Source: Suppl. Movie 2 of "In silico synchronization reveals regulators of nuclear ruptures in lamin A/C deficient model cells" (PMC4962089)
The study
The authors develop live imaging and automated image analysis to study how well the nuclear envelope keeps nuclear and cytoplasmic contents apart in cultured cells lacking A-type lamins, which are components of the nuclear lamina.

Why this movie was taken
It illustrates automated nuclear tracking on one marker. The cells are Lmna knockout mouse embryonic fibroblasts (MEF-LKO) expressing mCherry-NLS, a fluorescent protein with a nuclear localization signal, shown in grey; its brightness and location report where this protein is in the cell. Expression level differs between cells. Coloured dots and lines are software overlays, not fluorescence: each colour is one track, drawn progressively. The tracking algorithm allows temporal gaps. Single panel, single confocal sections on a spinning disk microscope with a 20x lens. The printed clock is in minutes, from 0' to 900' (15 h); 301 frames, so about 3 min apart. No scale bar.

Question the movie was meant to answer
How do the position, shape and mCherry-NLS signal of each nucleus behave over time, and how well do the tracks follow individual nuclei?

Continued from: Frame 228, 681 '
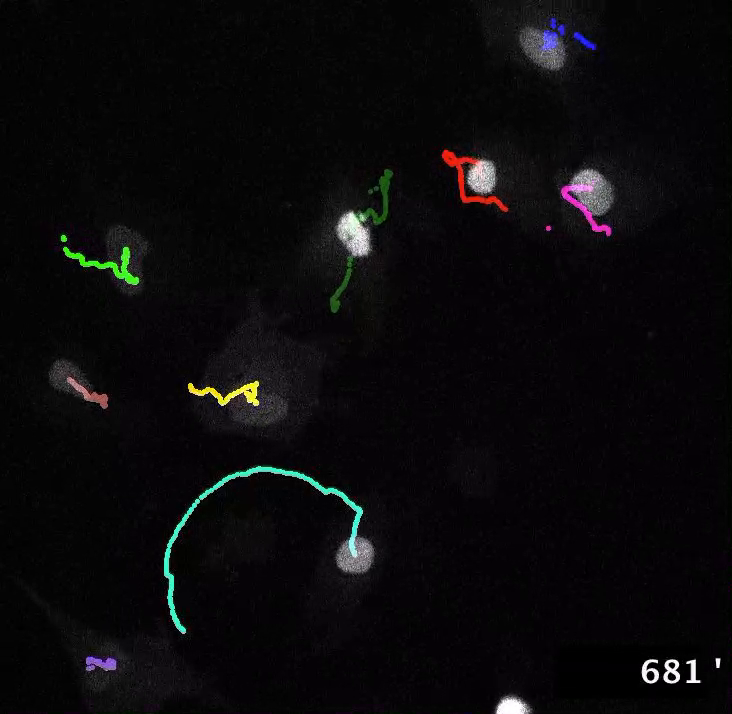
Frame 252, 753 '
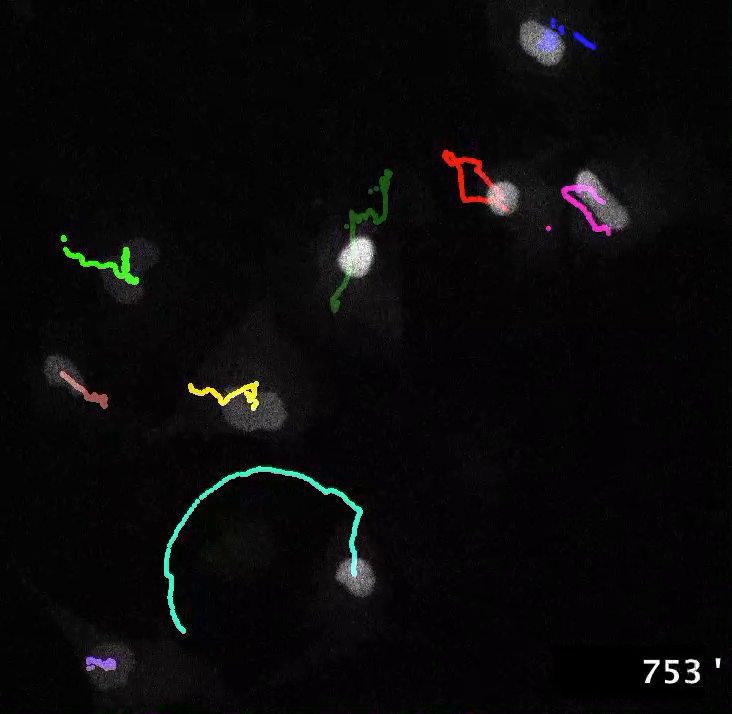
Repair dominates again, with no new abrupt emptying. Both cells that ruptured before 654' regain one nucleus each in place, supporting tears rather than mitosis. The broad nucleus above the lowest bright one refills steadily while its cytoplasm fades, becoming two-lobed again by 753'. The lower-left nucleus also recovers: a faint outline is clear by about 717' and sharper at 753', with haze remaining. Import therefore seems to resume after this cell's second rupture too, so repair is repeatable. The topmost nucleus keeps its contents as its second recovery continues.

The right-of-centre nucleus stretches from a rounded oval into a narrow, waisted form from about 717', still filled, probably under renewed cytoskeletal tension. The central nucleus does the opposite, losing its cleft and rounding by 717' before moving rearward into a broadening cell. Its right-hand neighbour turns back toward its starting region and dims, but the haze around it falls too, so a focus change or loss of reporter is more likely than leakage.

The dim upper-left nucleus remoulds into two broad lobes. Its average signal falls by only about a tenth and its cytoplasm does not brighten, so its barrier has probably held, and its track gains no visible points.

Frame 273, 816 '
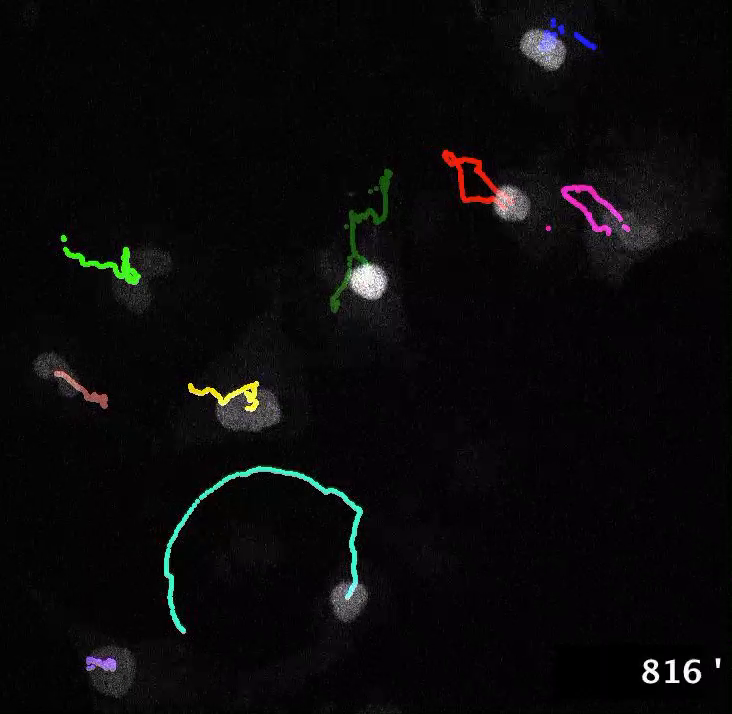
The right-of-centre nucleus ruptures for a second time. It stretches further and shifts along its long axis, still filled at 786', but by 789' it has lost more than half its signal, and by 795' mCherry-NLS has flooded the broad cell body and the nuclear outline is nearly lost. The nucleus was about as long and waisted just beforehand as at any time so far, which suggests that tension contributed, though other nuclei here have elongated without leaking and its first rupture followed loss of a notch. A faint single nucleus is emerging further along the same path by 816' in a still-spread cell, favouring a tear with early refilling over mitosis. Its first repair had held for almost nine hours. The track bridges the loss with separated points.

The two cells that ruptured before 654' keep recovering: the broad nucleus fills out and becomes less lobed, and the lower-left nucleus sharpens as its haze fades. The central nucleus rounds up while moving rearward, and its right-hand neighbour stays sharply bounded. The dim nucleus nearest the left edge becomes pinched into two unequal lobes while moving outward, without obvious flooding.

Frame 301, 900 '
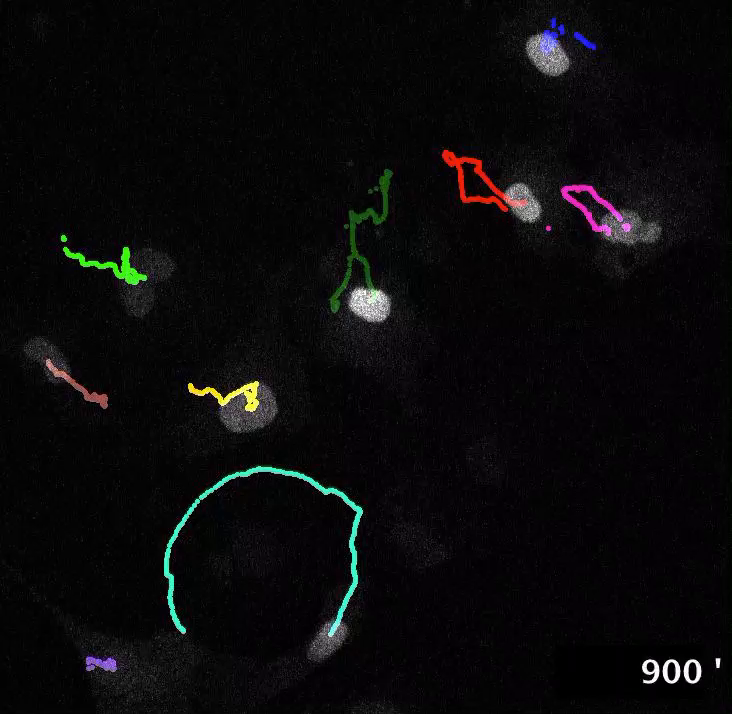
The lower-left nucleus ruptures for the third time. It still holds mCherry-NLS at 891', but by 894' its brightness has halved, and by 900' the protein has flooded a wide cell body and no nuclear outline remains. The cell is still spread with pointed extensions, and it refilled a single nucleus after each earlier loss, so another tear is likelier than mitosis, though the movie ends before recovery could show. The losses fall roughly four hours apart. Three events cannot establish a rhythm, but repair clearly leaves this envelope vulnerable.

The right-of-centre nucleus meanwhile refills after its second rupture: its outline sharpens through 885' as the cytoplasm fades, and by 900' it is a lobed nucleus with a small end lobe. The broad nucleus keeps its contents and rounds up as its haze clears.

The lowest bright nucleus stretches into a narrow oval and advances, followed continuously by its track. It dims somewhat, but so does its cytoplasm, so focus or reporter loss is likelier than leakage. The central nucleus continues rearward, and its right-hand neighbour narrows as it shifts away; both stay filled. Deformation alone still does not predict which envelope fails.

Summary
These fibroblasts keep mCherry-NLS nuclear by importing it faster than it leaks, behind an envelope lacking A-type lamins. Over 15 h that barrier failed abruptly ten times in five of the nine tracked cells. The dimmer two-lobed nucleus, later called the broad nucleus, emptied by 114' and again by 645'. The topmost emptied by 138' and 600', the central by 183', the rightmost tracked one (called right-of-centre in the later notes) by 258' and 789', and the lower-left by 396', 651' and 894'. The central nucleus also leaked partially at 66' and 81', and the lower-left cell probably began the movie recovering from an earlier loss.

Most nuclear signal was lost within one or two 3-minute intervals. After every loss except the last, one nucleus regained contrast in a spread cell, favouring rupture and resealing over mitosis. Half the lost nuclear brightness usually took about 50–100 minutes to return, and full recovery one to several hours, as expected if import must refill the nucleus. The central cell after 183' seemed faster, largely because its nuclear profile shrank. Meanwhile nuclei lobed, folded, stretched and rounded reversibly, and the lowest bright nucleus travelled a long arc without emptying.

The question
The movie answers the question largely, but only partly for tracking accuracy and shape. Nuclei move at very different rates and remodel within minutes, while their signal alternates between steady retention, sudden loss and gradual refilling. Frames at 63–171', 174–249', 255–327' and 597–681' show this best.

Tracks follow bright nuclei well, most clearly the lowest bright one from 0' to 900'. They pause or scatter when contrast disappears but usually rejoin the same cell (central at 207', rightmost at 816'). Weaknesses are an isolated probable error near the rightmost cell, lag on the dim nucleus nearest the left edge at 603', and missing points for the lower-left cell. I saw no identity swap, but there is no independent ground truth, and single sections cannot give full shape.

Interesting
Ruptures recur in the same cells: four of the five failing nuclei emptied at least twice, and the fifth had two partial leaks before its large one. Repair may leave a weak site, or some cells may carry higher load or less B-type lamin. In other mouse fibroblasts, a persistent bleb can be the site of repeated ruptures (PMC13761373), but this movie does not show where each hole opens. Recurrence is fairly certain, its cause is not. Imaging lamin B1 with a rupture-site marker such as BAF or cGAS, in many cells, would show whether the same site reopens.

Deformation predicts rupture only sometimes. The central nucleus at 180' and the rightmost at 786' were each about as elongated and irregular as they ever became just before emptying, but the other losses followed ordinary outlines: the topmost emptied from a smooth oval by 600', while the central nucleus stayed filled when hooked at 375'. Local lamina gaps or pressure may matter more than outline. Confidence is moderate, because small herniations could lie out of plane. Fast 3D imaging with lamin and actin labels, with and without a myosin inhibitor, would test this.

The lowest bright cell keeps turning the same way through about three quarters of a circle. A dim, untracked nucleus lies near the centre of that circle throughout, so the cell may be skirting this neighbour, or it may have a turning bias. This is speculative from one cell; brightfield imaging and isolated cells would separate the explanations.

